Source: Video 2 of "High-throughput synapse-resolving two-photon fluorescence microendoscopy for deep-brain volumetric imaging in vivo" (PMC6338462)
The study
The authors add a Bessel focus, an excitation focus stretched along the depth axis, to two-photon microendoscopy through GRIN lenses (thin rod lenses placed in the brain). A single 2D scan then gives a projection of a volume. They test this on beads, brain slices and living mice.

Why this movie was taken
It is an example recording of spontaneous activity from one animal (Mouse 2), an awake, head-fixed Vgat-Cre mouse. Cre-dependent virus puts the calcium sensor GCaMP6s (brighter when calcium rises) in GABAergic neurons of the lateral hypothalamus, about 5 mm deep, viewed through an implanted 0.5-mm-diameter singlet GRIN lens. The imaged volume is 310 × 310 × 63 µm, shown in greyscale. Left: unregistered images. Right: the same recording after rigid, then non-rigid, correction of sideways motion. The printed clock runs from 0 to 2 min 41 s. Scale bar 20 µm. Whether this session was at the end of the light or dark cycle is not stated.

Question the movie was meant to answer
How do the position, focus and brightness of the labelled neurons behave over time in an awake mouse, before and after motion correction?

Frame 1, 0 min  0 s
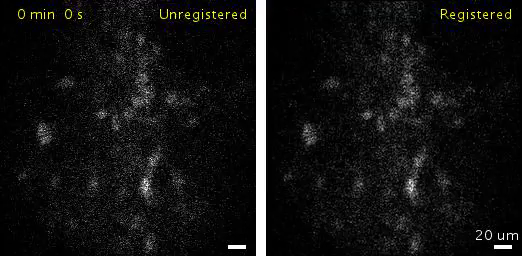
GABAergic neurons of the lateral hypothalamus are being watched in an awake mouse. From other work, this mixed population helps control feeding, reward seeking and arousal, and different cells fire at different moments of behaviour. When such a neuron fires, calcium enters through voltage-gated channels and binds GCaMP6s, which brightens. The sensor decays over a second or more, so it reports bursts better than single spikes. Cre restricts it to Vgat-expressing cells, so unlabelled neighbours, including glutamatergic and orexin neurons, stay dark.

The recording asks which cells change calcium spontaneously, and whether tissue movement shifts or defocuses them. Breathing, heartbeat and body movements can all displace the brain. The 63 µm depth projection should keep cells in view through small axial shifts, but it also overlays cells from different depths.

At the start, roughly a dozen or more cell-sized signals stand out: a well-isolated soma at one side, a crowded central group that probably includes overlapping cells, and a bright elongated pair below it. Diffuse signal between them probably comes from neurites and out-of-focus cells. Brightness differs among cells, but one frame cannot separate high calcium from strong expression. Both versions show nearly the same arrangement, so little displacement is evident yet.

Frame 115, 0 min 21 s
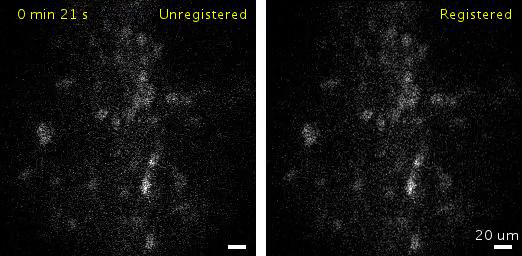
Some GABAergic neurons share a modest calcium rise about 10 s in, then return to their starting level by 21 s. A soma between the isolated soma and the pair brightens by roughly 30% at 10–12 s, and the upper member of the pair, the small cell beside the central group and parts of that group by about 10–20%. The isolated soma and the lower member of the pair change by only a few per cent, so this is not a general change in illumination. Firing shared by part of the population, perhaps through a common input, would do this; a slight focus shift is a weaker possibility. Steady fluorescence in the other cells does not prove silence, because tonic firing can hold calcium at a plateau and noise can hide small transients.

The tissue is quiet mechanically. Even without registration, cells stay within about 2 µm, so the animal was probably fairly still, or any movement reaching this depth was small. The calcium rise therefore does not need a visible displacement.

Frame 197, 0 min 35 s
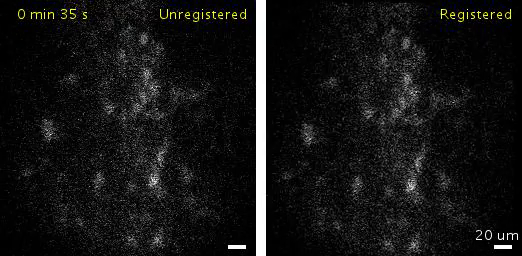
The hypothalamic tissue has moved relative to the implanted lens, and the shift came abruptly, between about 34.4 and 34.8 s, after some 13 s of stable positions. Without registration, the pair and lower-edge soma are already displaced by about 8–10 µm in the first affected scan, while the top of the central group is still in place. That order fits movement beginning partway through a line-by-line scan. By 35 s the pair and lower-edge soma lie about 9–10 µm away, the isolated soma about 6 µm and cells above the central group only about 2 µm, so tilt or deformation may also contribute. A body movement or postural change probably drove it, though behaviour is not shown.

Registration returns cells to within about 2 µm, but the lateral neurites or cells dim by about a quarter, which blur or axial displacement could explain. The GABAergic soma between the isolated soma and the pair brightens by about 20%, possibly the start of a movement-linked calcium rise. The same soma and several others had also risen slightly at 28–31 s and settled again, with the tissue almost still.

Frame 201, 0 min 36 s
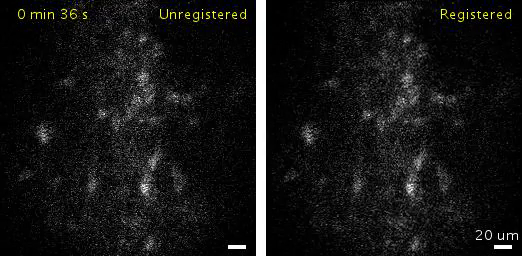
The hypothalamic tissue springs back to its resting position, which points to a transient, elastic displacement instead of a lasting slip against the lens. The return takes no more than about 0.4 s: without registration, the elongated pair moves by roughly 10–13 µm, the isolated soma by about 8 µm and cells above the central group by about 3 µm. Uncorrected and registered positions now nearly coincide.

The brightness of several GABAergic neurons does not reverse with position. The soma between the isolated soma and the pair is about 40% brighter than just before the movement, and the top of the central group about 35%, although both are back in place. Displacement cannot easily explain a rise that outlasts it, so these cells probably fired during the movement and loaded GCaMP6s with calcium; a lingering axial offset is a less likely alternative. The isolated soma barely changes, so any response is selective. By contrast, the lateral signals regain compact spots and the extra cell near the lower edge fades as soon as the tissue returns, faster than GCaMP6s normally decays, which favours restored position or focus.

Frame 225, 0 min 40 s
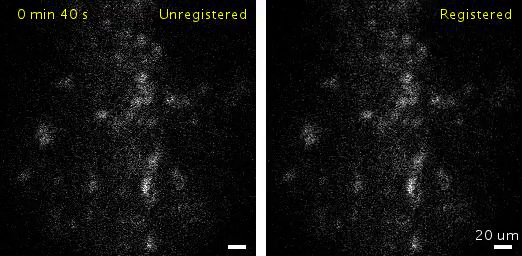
The GABAergic neurons begin to come down from a calcium rise that accompanied the movement. The soma between the isolated soma and the pair is about 50% or more above its earlier level just after the return and about 30% above it by 40 s. Cells in the chain trailing from the central group, the top of that group and one of the cells above it follow the same course. A fall over about 4 s fits falling calcium and GCaMP6s decay better than photon noise. Movement, or the arousal that goes with it, probably recruited these cells, but the frames cannot say which came first.

The tissue holds its recovered position to within about 1 µm for these 4 s, so sideways motion does not cause the fading. The isolated soma and the lower member of the pair stay within about 10% of their earlier brightness, which argues against a general change in focus or illumination. The cell beside the pair stays visible with a hint of a ring, as expected when cytosolic GCaMP6s surrounds an unlabelled nucleus.

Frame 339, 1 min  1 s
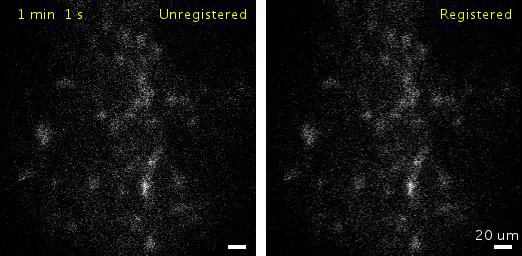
Part of the GABAergic population has a second, smaller calcium rise and then returns to its resting level. Around 47 s the tissue twitches by about 2–4 µm and returns within a few tenths of a second. From about 47.5 to 51 s, the soma between the isolated soma and the pair, some cells above the central group, the upper member of the pair and parts of the central group and its chain are about 10–25% brighter than shortly before. They fade over the next several seconds, and most are near baseline by 1 min 1 s; only the near part of the chain falls somewhat below it.

The rise outlasts the twitch by seconds, and the isolated soma and lower member of the pair do not share it. A burst of firing linked to a small movement or brief arousal could explain this, with calcium then pumped out; slight axial drift is possible but would have to spare those two cells. The dimming after about 50 s is therefore better read as recovery than as a new fall in firing. Apart from the twitch, cells hold position without registration.

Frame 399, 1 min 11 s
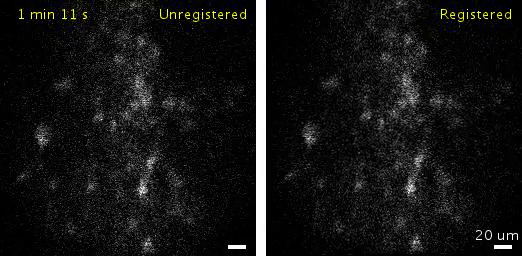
The hypothalamic tissue begins another displacement only at the end of this interval, and several GABAergic neurons brighten with it. Cells hold position until just after 1 min 10 s, then by 1 min 11 s the central group, the elongated pair and the small cell beside the group have shifted together by roughly 3–6 µm without registration. The isolated soma moves about 3 µm, so tilt or deformation is weakly suggested. A small body movement is the likely cause, but these frames do not show whether the tissue will spring back.

Before the shift the neurons are quiet, near or slightly below their early brightness, and the chain trailing from the central group is at its faintest. As movement begins, the centre of that group rises by roughly 30%, its top by about 25%, and a cell above it and the soma between the isolated soma and the pair by some 15–20%. The isolated soma and lower member of the pair rise by less than 10%. A movement-linked calcium rise is probably starting, although the overlap with motion means a focus change cannot yet be excluded.

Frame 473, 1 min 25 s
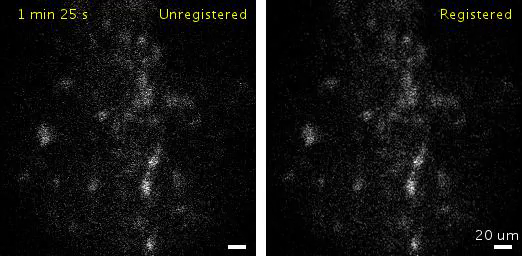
Many GABAergic neurons carry a calcium rise through the movement and then slowly lose it. The central group, the cells above it, the upper member of the pair and the soma between the isolated soma and the pair are about 15–40% brighter at 1 min 11–17 s than just before the shift, and most have come down by 1 min 21–25 s. The isolated soma and the lower member of the pair stay within about 10%. The rise outlasts most of the displacement and spares some cells, so shared firing explains it better than focus change or photon noise, though a small axial offset could add to it.

The hypothalamic tissue first moves further, to about 5–6 µm at 1 min 12 s without registration. About half of this is recovered within roughly 0.4 s, and the rest creeps back by about 1 min 18 s. The slow tail could be gradual postural relaxation or viscoelastic creep against the lens. By 1 min 25 s, cells are within about 1–2 µm of their starting positions, so little lasting offset is evident.

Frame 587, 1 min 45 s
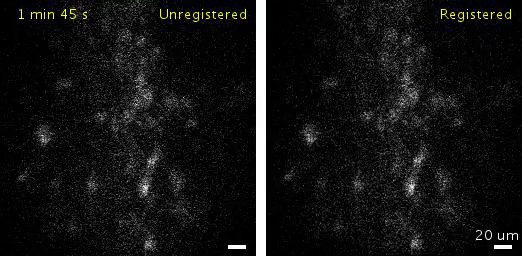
The GABAergic neurons drift through a low point and a modest recovery while the tissue is almost at rest. The central group's top, the near end of its chain and the cells above it are faintest around 1 min 30–35 s, then brighten by about 15–25% by 1 min 40–45 s; the soma between the isolated soma and the pair brightens by a little over 10% and begins rising slightly sooner. The isolated soma and the lower member of the pair change less. A small shared increase in firing could do this, but slow axial drift could also contribute, and the change is modest against photon noise. The small cell beside the central group shows no clear change.

Without registration, cells stay within about 2 µm for most of the interval, with an excursion of roughly 3 µm near 1 min 42–44 s that relaxes. By 1 min 45 s the main cells nearly coincide with their registered positions, so the earlier displacement left no lasting slip.

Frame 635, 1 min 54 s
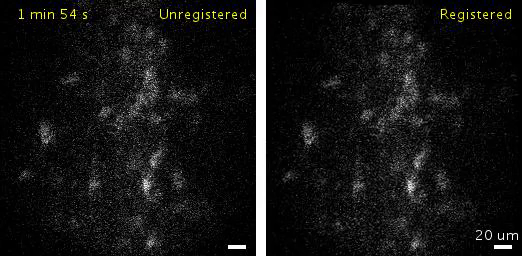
The hypothalamic tissue moves again after some 8 s near rest. Without registration, the pair, the isolated soma and the small cell beside the central group shift by about 4–6 µm at 1 min 53 s while the top of the central group is still in place. By 1 min 54 s the pattern has reversed: cells above the central group are displaced by about 10 µm, its top by about 8 µm and the lateral cell by about 6 µm, while the pair and lower-edge soma are nearly back. Cells higher in the field are scanned first, so one outward movement and recoil, each caught partway through a line-by-line scan, explains both patterns. A different kind of deformation is not needed. A body movement is the likely cause.

The soma between the isolated soma and the pair is quiet beforehand, then brightens by about 35% during the second of these scans, after it has returned almost to its place. This probably marks the start of a calcium rise. The central group and its chain merge into a more continuous signal, which scan distortion can explain.

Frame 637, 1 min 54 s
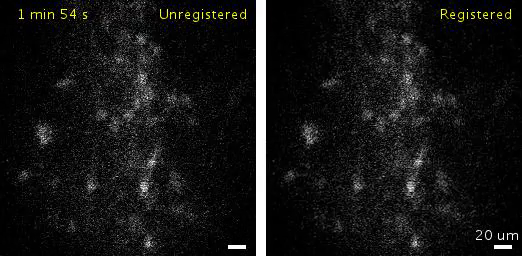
The hypothalamic tissue is back from the third displacement within the same clock second, so this was another brief, elastic excursion, probably ending as a body movement relaxed. Without registration, cells above the central group move about 10 µm, the top of that group about 8 µm, the lateral cell about 6 µm and the small cell beside the group about 4–5 µm. The isolated soma, pair and lower-edge soma return only 2–4 µm. Raw and registered positions now nearly coincide. So fast a recoil fits movement during the line-by-line scan as the cause of the gradient.

The soma between the isolated soma and the pair is now more than 40% brighter than before the movement, and the top of the central group about 20%, although both are back in place. Position therefore does not account for the rise, and calcium entering during firing probably does. The chain trailing from the central group separates into distinct spots again, which supports scan distortion as the cause of its merging. The lateral cell still looks elongated, so that shape is probably its own.

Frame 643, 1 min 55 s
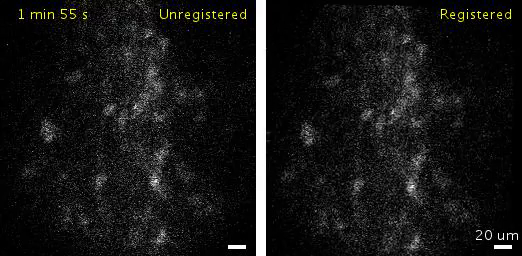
The hypothalamic tissue is displaced a fourth time, less than a second after the last recoil, so these are probably linked excursions within one bout of body movement. Without registration, the elongated pair and cells near the lower edge start to shift while the central group is still in place. Within about 0.4 s, most cells lie some 9–13 µm from their starting positions, but the isolated soma has moved only about 5 µm. The staggered start fits movement beginning partway through a line-by-line scan. The isolated soma's smaller shift suggests some tilt or deformation, or less lateral magnification near the edge of the lens.

Registration largely restores the positions, but the top of the central group becomes diffuse, the link within the pair blurs, and the lateral neurites or cells dim, as expected from blur or axial displacement. The soma between the isolated soma and the pair stays about 40–50% above its level before the bout, including while the tissue was briefly back at rest, and the small cell beside the central group is also about 20–25% brighter. These two probably carry a calcium rise that the movement cannot explain.

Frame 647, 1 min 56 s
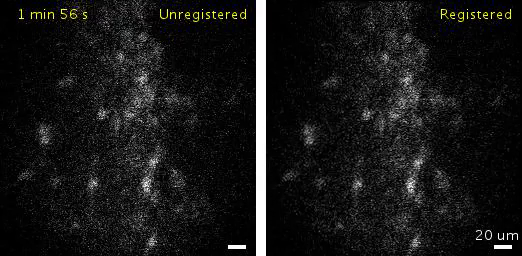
The hypothalamic tissue recoils from the fourth displacement within about 0.4–0.7 s, so this too was a brief elastic excursion, probably ending as the body movement relaxed. Without registration, the lower-edge soma returns first and the elongated pair gets partway back while the central group is still displaced; the rest then follows. As on the way out, that order fits movement partway through a line-by-line scan. The isolated soma moves back about 6 µm, whereas the small cell beside the central group and the upper member of the pair, scanned just before and after it, return about 8–9 µm. Scan timing alone does not easily give that order, so some tilt or stretch, or optical distortion near the lens edge, may contribute. Raw and registered positions nearly match again.

The top of the central group and the upper member of the pair become compact as blur ends. The soma between the isolated soma and the pair has climbed to about 70% above its level before the bout while the isolated soma and the lower member of the pair hold theirs. Repeated firing through the bout, adding calcium faster than it is cleared, fits this stepwise climb.

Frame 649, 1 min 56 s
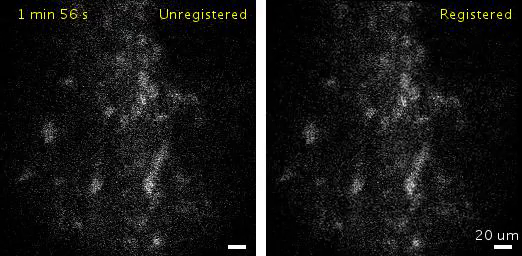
The hypothalamic tissue is displaced a fifth time, within the same clock second as the last recoil, so the bout of probable body movement is continuing. Without registration, the small cell beside the central group shifts about 8 µm and the isolated soma and lower-edge soma about 5 µm, while the lower member of the pair moves only about 3 µm and the top of the central group hardly at all. The undisturbed top and displaced middle fit movement that starts during one pass of the scan and then varies.

The upper member of the pair becomes a slanted streak, as expected if its top was displaced more than its base during the scan. Registration leaves this streak and a shift of about 3 µm in the small cell.

The soma between the isolated soma and the pair is now about 75% brighter than before the bout, and the near part of the chain about 50%. The isolated soma and the lower member of the pair stay within 10%. Blur would lower, not raise, the brightness of a cell, so a calcium rise in selected GABAergic neurons is the better explanation. The cell beside the pair fades too fast for GCaMP6s decay, which favours blur or focus there.

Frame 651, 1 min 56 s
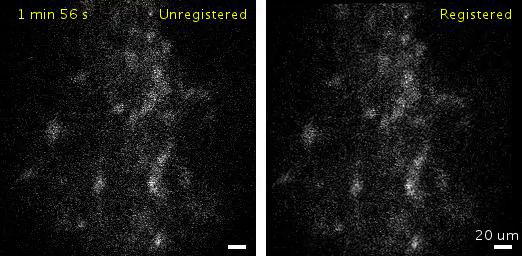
The hypothalamic tissue swings further out in the fifth displacement instead of recoiling, so any fall late in the previous scan was not the end of this excursion. Without registration, the top of the central group moves a further 15 µm or so and the small cell beside it about 10 µm, but the lower member of the pair moves only about 5 µm and the lower-edge soma about 3 µm. The isolated soma, scanned between the small cell and the pair, moves an intermediate 7 µm. That gradient fits a pull that peaks early in a line-by-line scan and then eases, with no need for extra tilt here.

The upper member of the pair shortens back from its slanted streak, which supports scan distortion as the streak's cause. The chain fuses with the central group into a slanted band, as in the third displacement, and the lateral neurites or cells dim. Registration leaves the small cell and the lateral cell about 4 µm off.

The soma between the isolated soma and the pair remains about 60% brighter than before the bout, although distorted like its neighbours. Its brightness has now stayed high through both rest and displacement, which supports raised calcium.

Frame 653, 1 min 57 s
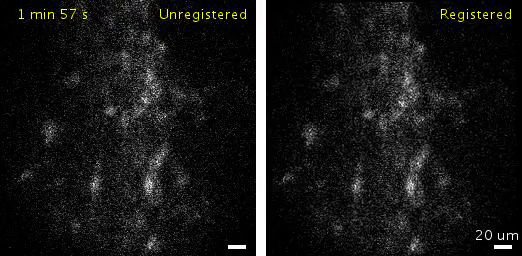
The hypothalamic tissue is now recoiling from the fifth displacement, but only partway, so the pull has eased without being fully released. Without registration, the small cell beside the central group and the top of that group move back about 8–9 µm, the lower-edge soma about 9 µm, and the isolated soma and the pair 4–5 µm. Most cells remain some 4–9 µm from their starting positions, while those scanned last are only about 2 µm away. That fits a recoil still under way during this scan, with less shear than before.

The band fused with the central group breaks up again into a bright patch and separate spots along the chain, which supports distortion as the cause of the fusion. The bright patch is about 55% above its level before the bout, the soma between the isolated soma and the pair about 75%, and the small cell about 35%. The isolated soma is unchanged or slightly dimmer. Several GABAergic neurons therefore probably hold raised calcium together, most likely from firing during the movement, though better focus could sharpen the patch.

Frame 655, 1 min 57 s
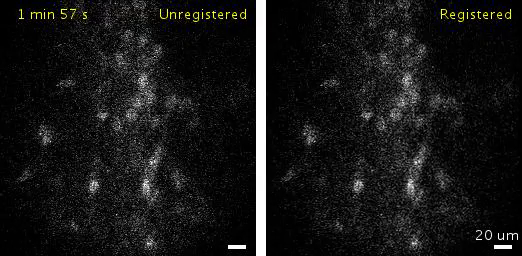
Several GABAergic neurons reach their brightest state just as the hypothalamic tissue comes home. The soma between the isolated soma and the pair is about twice as bright as before the bout, and the top of the central group, the near part of its chain and the small cell beside it are about 40% brighter. The isolated soma is unchanged and the lower member of the pair rises less than 10%. A general gain in focus would brighten those bright cells too, so calcium accumulated through repeated firing is the better explanation. Firing during the movement, or arousal that accompanies it, could supply it. Less blur during the scan probably adds to the sharper outlines in the chain.

Without registration, the small cell and the top of the central group move back about 8 µm, the isolated soma and pair about 4–5 µm and the lower-edge soma only about 2 µm, all within the same clock second. Most cells now lie within about 1–2 µm of their registered positions, so the partial return in the previous scan was a stage in an elastic recovery and not a new resting position. The body movement is probably ending.

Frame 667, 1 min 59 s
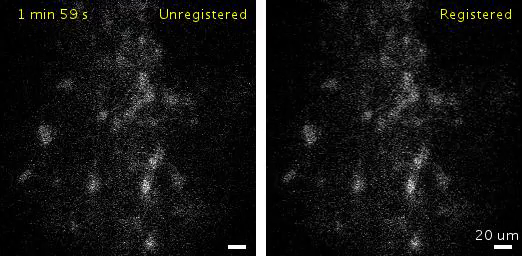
The GABAergic neurons begin to lose the calcium gained during the bout while the tissue comes to rest. The soma between the isolated soma and the pair falls from about twice its level before the bout to some 45% above it by 1 min 59 s. The top of the central group, its chain and the small cell beside it also fade but mostly remain brighter than before the movement. The isolated soma and the lower member of the pair show no lasting change. Shared fading over seconds, after positions have settled, fits the end of firing and the slow decay of calcium and GCaMP6s better than photon noise. A small axial recovery could contribute.

Without registration, the isolated soma, the pair, the small cell and the lower-edge soma hold position for these 2 s. They lie only about 1 µm from their registered positions, so the fast recoil has ended and little strain is evident.

The chain blends into a continuous band, separates and blends again while the tissue is still. Its earlier merging and splitting was therefore weaker evidence for motion distortion than I suggested.

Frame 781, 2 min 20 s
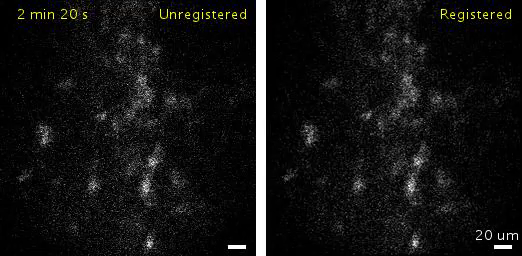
The GABAergic neurons answer another movement with a renewed calcium rise, then slowly relax. The soma between the isolated soma and the pair is still well above its level before the bout when the tissue jerks at 2 min 5 s. It then brightens by a further quarter or more and peaks at about 2 min 6–10 s. Some cells above the central group, its chain and top, the upper member of the pair and a dim cell near the field's edge rise by about 10–20%. Most then decline over the next 10 s, but the soma stays about 50% above its early level at 2 min 20 s. The isolated soma and the lower member of the pair change by less than 10%. This repeat strengthens the link between movement and calcium in some cells, although arousal could drive both.

Without registration, the jerk moves most cells by about 4–8 µm and is largely over within 0.4 s, with only slight shifts of 2–3 µm in the following second or two. Cells otherwise hold position, so the movement had not stopped for good after the earlier bout, but the tissue recovers elastically again.

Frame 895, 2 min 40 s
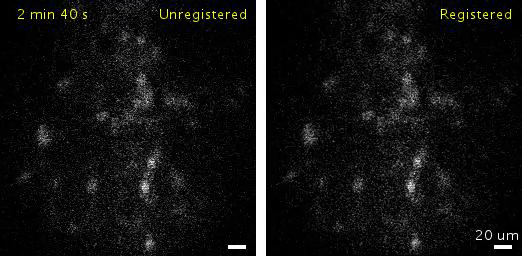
The calcium raised by the earlier movements drains away while the hypothalamic tissue stays at rest. The soma between the isolated soma and the pair fades from about 60% to about 20% above its early level by 2 min 34–38 s, with only a small rise by 2 min 40 s, and some cells above the central group and parts of its chain also return to baseline. With cells in place and the isolated soma and lower member of the pair steady, falling calcium after a period of raised firing explains this best. The fall is slower than GCaMP6s decay alone, so firing probably tapered gradually; slow axial drift could add to it.

Not every cell follows. The upper member of the pair, the lower-edge soma and the lateral cell remain somewhat brighter than at the start, while a dim soma between the pair and the lower edge is now about a third fainter. Slow changes in opposite directions could reflect activity or a small change in depth.

Without registration, cells stay within about 2 µm and nearly match their registered positions, so no lasting slip against the lens is evident.

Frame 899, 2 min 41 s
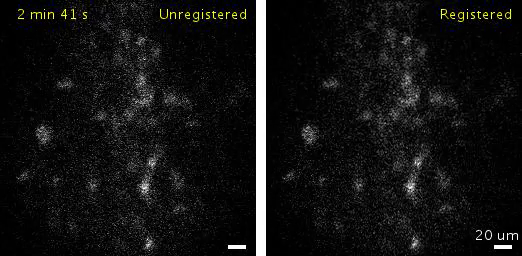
The GABAergic neurons and the hypothalamic tissue stay essentially unchanged over this last fraction of a second. Without registration, the isolated soma, the elongated pair and the lower-edge soma hold position to within about 2 µm, so no new body movement appears to reach this depth before the recording ends.

The small cell beside the central group becomes fainter, while the upper member of the pair softens and partly recovers, and the cells above the central group fade and return. The centre of the central group keeps its brightness. Cells changing or reversing within about half a second, in no common direction, fit photon noise better than firing, because GCaMP6s usually decays more slowly. The soma between the isolated soma and the pair ends only slightly above its early level, again within noise, so its last small rise cannot be read as renewed activity.

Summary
GABAergic neurons of the lateral hypothalamus, which other work links to feeding, reward and arousal, report firing as calcium-driven brightening of GCaMP6s. Here some of them brighten with tissue movements and fade over seconds afterwards. The soma between the isolated soma and the pair is clearest: about 40–50% brighter after 36 s, about twice as bright at 1 min 57 s, and bright again after 2 min 5 s, before declining towards baseline. Parts of the central group, its chain and cells above it share smaller rises. The isolated soma and lower member of the pair stay nearly constant.

The tissue moves in brief episodes. It shifts roughly 10 µm at 35 s and springs back at 36 s. A shift reaching 5–6 µm at 1 min 12 s recovers partly at once and then slowly. A bout of three excursions follows at 1 min 53–57 s, the largest reaching about 15–17 µm, and a jerk of 4–8 µm at 2 min 5 s. Body movement probably drove these, but behaviour was not shown.

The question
Position is clear: cells stay put for most of the recording, shift briefly and unevenly, and return to within about 2 µm. Registration restores most positions, but leaves some cells about 4 µm off at 1 min 56 s.

Focus is less certain. Main cells stay visible in the long depth projection, as expected because an extended focus tolerates small axial shifts (PMC4032997). Some lateral cells dim or blur only while displaced; axial movement or blur during the scan could each cause this.

Brightness is not steady. Rises in selected cells outlast the displacements by seconds while other cells do not change, so calcium explains them better than motion or noise. Without a calcium-independent marker, a small lingering axial offset cannot be excluded.

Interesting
1. Calcium rises accompany each larger movement, and a small one follows a twitch at 47 s. A modest rise at 10 s comes without a clear displacement. Movement or arousal may recruit part of this population; other work finds Vgat cells tuned to different behaviours and sleep–wake states (PMC7430996). Confidence is high for the main soma's timing, moderate for calcium, low for the cause. Synchronised video, muscle and pupil recordings would test this.

2. Cells scanned later often shift first at movement onset and return first on recoil, so scan timing explains much of the uneven displacement. The isolated soma moves less than its scan neighbours at 1 min 55 s but not at 1 min 56 s. Real tilt therefore has only low to moderate confidence. Faster scanning or a reversed scan direction would separate these.

3. A dim soma between the pair and the lower edge fades by about a third over the recording, while the upper member of the pair and the lower-edge soma brighten by roughly 20%. Slow activity changes or slight depth drift could do this. Confidence is low. A calcium-independent red marker across depth would test it.

